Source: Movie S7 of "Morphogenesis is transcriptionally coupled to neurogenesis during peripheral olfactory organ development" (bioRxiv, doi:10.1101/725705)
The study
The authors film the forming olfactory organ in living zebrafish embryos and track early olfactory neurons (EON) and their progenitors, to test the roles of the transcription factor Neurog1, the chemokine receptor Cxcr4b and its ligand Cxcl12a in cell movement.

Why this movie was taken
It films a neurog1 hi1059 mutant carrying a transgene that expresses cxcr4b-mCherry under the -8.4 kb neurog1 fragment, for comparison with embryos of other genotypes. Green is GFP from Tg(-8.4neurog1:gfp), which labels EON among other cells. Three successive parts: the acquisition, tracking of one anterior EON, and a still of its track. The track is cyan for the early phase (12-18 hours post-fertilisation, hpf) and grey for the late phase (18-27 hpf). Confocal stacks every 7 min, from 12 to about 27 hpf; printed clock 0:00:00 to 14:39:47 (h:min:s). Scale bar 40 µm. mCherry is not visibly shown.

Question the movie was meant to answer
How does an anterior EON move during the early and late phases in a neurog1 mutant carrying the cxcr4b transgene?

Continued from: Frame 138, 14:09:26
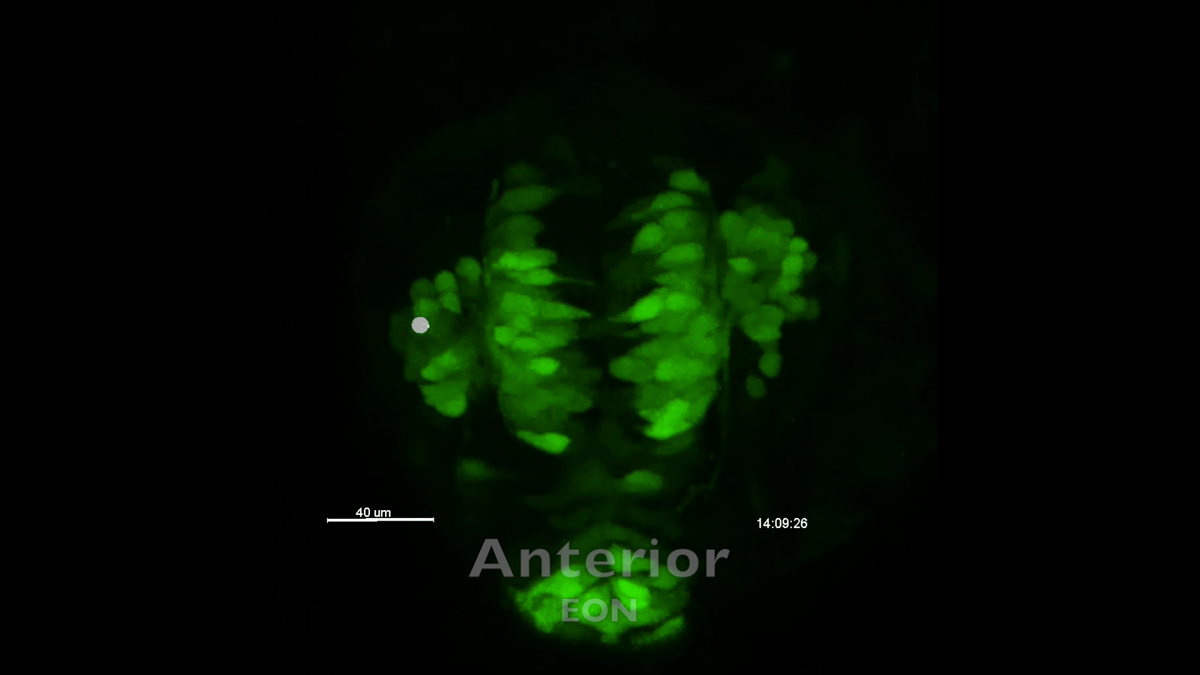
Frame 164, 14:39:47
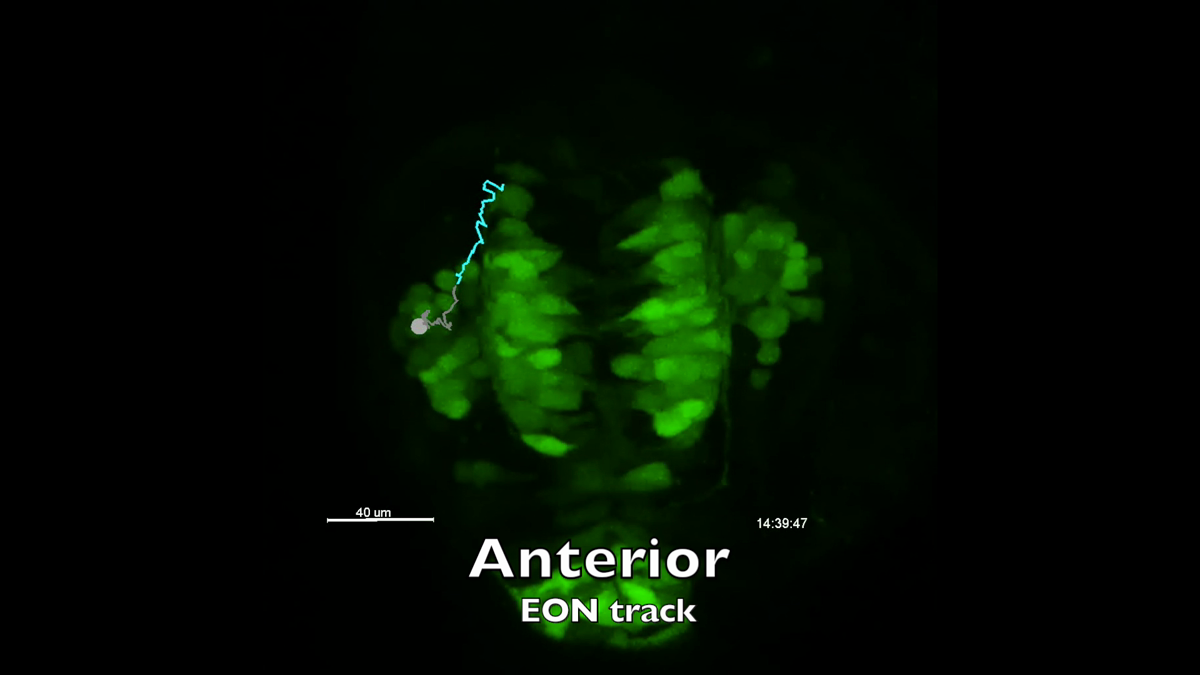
The completed track shows the anterior EON migrating persistently toward its group in the early phase, then settling. Between 12 and 18 hpf it moves roughly 38 µm posteriorly and 17 µm outward, or about 7 µm per hour net. After an initial sideways hook, the path is nearly straight, with only small zigzags, as expected of a cell following a guidance cue. The late path continues posteriorly for about 15 µm, then turns outward and doubles back on itself, averaging only about 2.4 µm per hour net, which suits packing by neighbours. Over the last half hour the cell is essentially still.

In the companion films, an anterior EON in a control carrying the same transgene makes a similar early path, about 23 µm posteriorly and 16 µm outward. In a neurog1 mutant without the transgene, two anterior EON instead end the early phase about 29 and 46 µm anterior to their starts and turn posterior only later. This path therefore supports the idea that Cxcr4b restores the response to Cxcl12a downstream of Neurog1. It is one cell, uncorrected for tissue movement, and middle EON in that mutant drift anteriorly by 41 and 62 µm too, so drift-corrected tracks must show how complete the rescue is.

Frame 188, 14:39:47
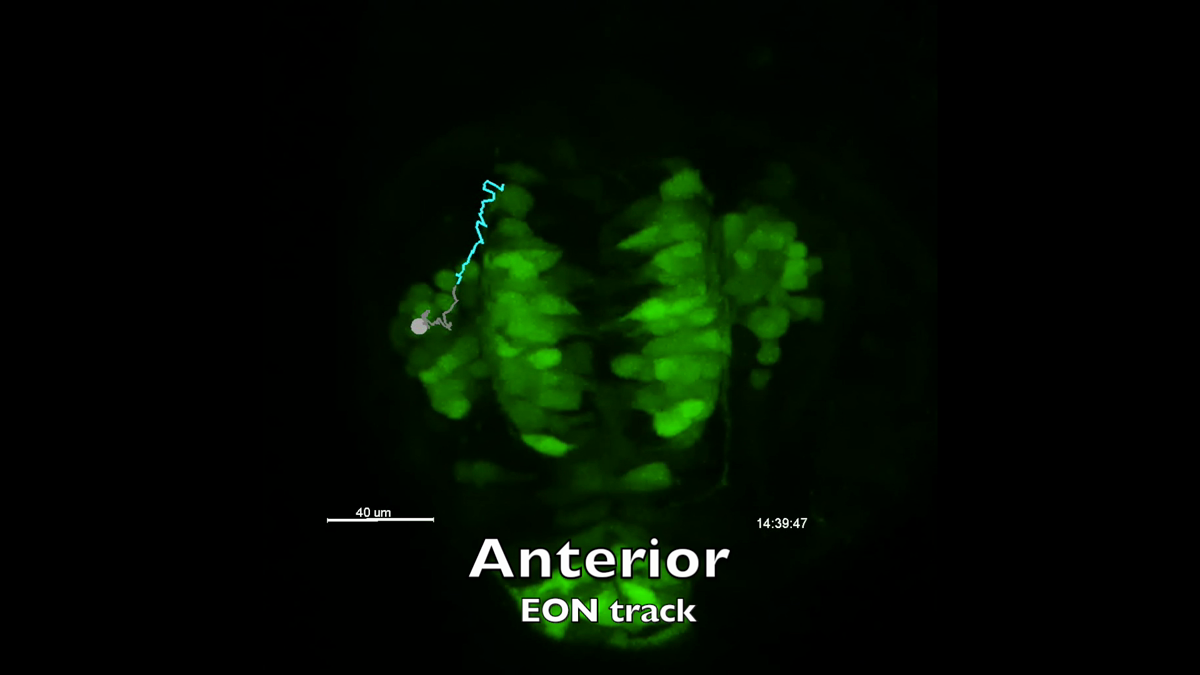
The olfactory system does not change here: the film holds its last time point, at about 27 hpf, so the motionless cells are a frozen image rather than evidence that movement has stopped.

The finished track does sharpen one point. I summed up the late phase as settling, but the anterior EON also ends about 14 µm farther from the brain than at 18 hpf, nearly as far as its late posterior gain of about 15 µm. The early phase is therefore mainly posterior migration, and the late phase changes direction as well as slowing. This matches the path of anterior placode cells in other embryos, which actively converge and are then displaced away from the brain, mostly passively (PMC5561127). Passive displacement is probably at work here too, since nearby cells shared part of the outward shift.

The early path is what Cxcr4b-restored guidance predicts without Neurog1 protein, but with one track and mCherry not visible, rescue is supported rather than proven. A drift-corrected comparison with mutants lacking the transgene remains decisive.

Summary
Early olfactory neurons (EON) assemble on each side of the forebrain by converging from loose bands into compact groups, probably through crawling, collective movement and adhesive packing. At 0:00 (about 12 hpf), GFP-positive cells are weak and scattered. In the first hour the bands spread apart slightly; from about 1:00 to 6:30, separate cells join their groups from both ends, so convergence proceeds in this embryo without functional Neurog1. GFP rises meanwhile, showing that the reporter fragment does not need that protein.

By about 8:00 one group is compact; the other stays longer (about 75 versus 50 µm at 10:00). The tracked anterior EON travels posteriorly until roughly 8:00, then mostly jostles and shifts outward within its group. After 10:00, bulk convergence has largely stopped. Cells exchange neighbours, probable axons extend around the forebrain, and forebrain cells brighten, many tapering toward the midline. At 14:39:47 (about 27 hpf) both groups are in place and similar in length (about 58 µm, leaving out one stray posterior cell).

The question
The movie clearly shows how this one anterior EON moves. From 0:00 to about 6:00 it moves roughly 38 µm posteriorly and 17 µm outward (about 7 µm per hour net), nearly straight after an initial hook. In the late phase it gains about 15 µm more posteriorly, mostly before 8:05, and 14 µm outward, along a folded path at about 2.4 µm per hour net. The marked frames at 0:00, 4:33, 6:34, 8:05 and 11:37, and the final track, show this. Head drift does not explain the main early run, because from 1:31 to 4:33 the head margin moves the other way. It answers only partly whether Cxcr4b restores guidance. In companion films a transgene-carrying control EON moves alike (about 23 µm posteriorly, 16 µm outward), whereas two anterior EON in a neurog1 mutant without the transgene end the early phase 29 and 46 µm anterior to their starts. That fits rescue, but middle EON in that mutant also drift anteriorly, and here there is one cell, uncorrected for tissue movement, without visible mCherry.

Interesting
First, the two groups converge unequally in time: one stays longer until after 12:00 and leaves a cell behind posteriorly from about 12:59, while the other gains a late anterior cell. Rescue may differ between sides or cells, perhaps with receptor level. The difference is clear, its cause uncertain; tilt could contribute. Imaging mCherry in many embryos, with three-dimensional group measurements, would test this.

Second, the tracked EON moves posteriorly for about two hours past 18 hpf, then turns outward with its neighbours. In other embryos active convergence also gives way to largely passive lateral displacement (PMC5561127), so this sequence may be preserved without Neurog1. I am fairly confident of the motion, less of the cause. Subtracting neighbour and brain movement, and blocking Cxcr4 signalling after 18 hpf, would separate the two.

Third, a beaded process beside the forebrain lengthens from about 11:00 and turns toward the midline by 13:10; another arcs around the anterior forebrain, reaching about 48 µm at 11:52 before breaking into specks. Both are probably axons, so neuronal wiring may proceed without Neurog1, but their parent cells are unknown. Photoconverting single cells or sparse membrane labelling would show whether they are olfactory or forebrain.

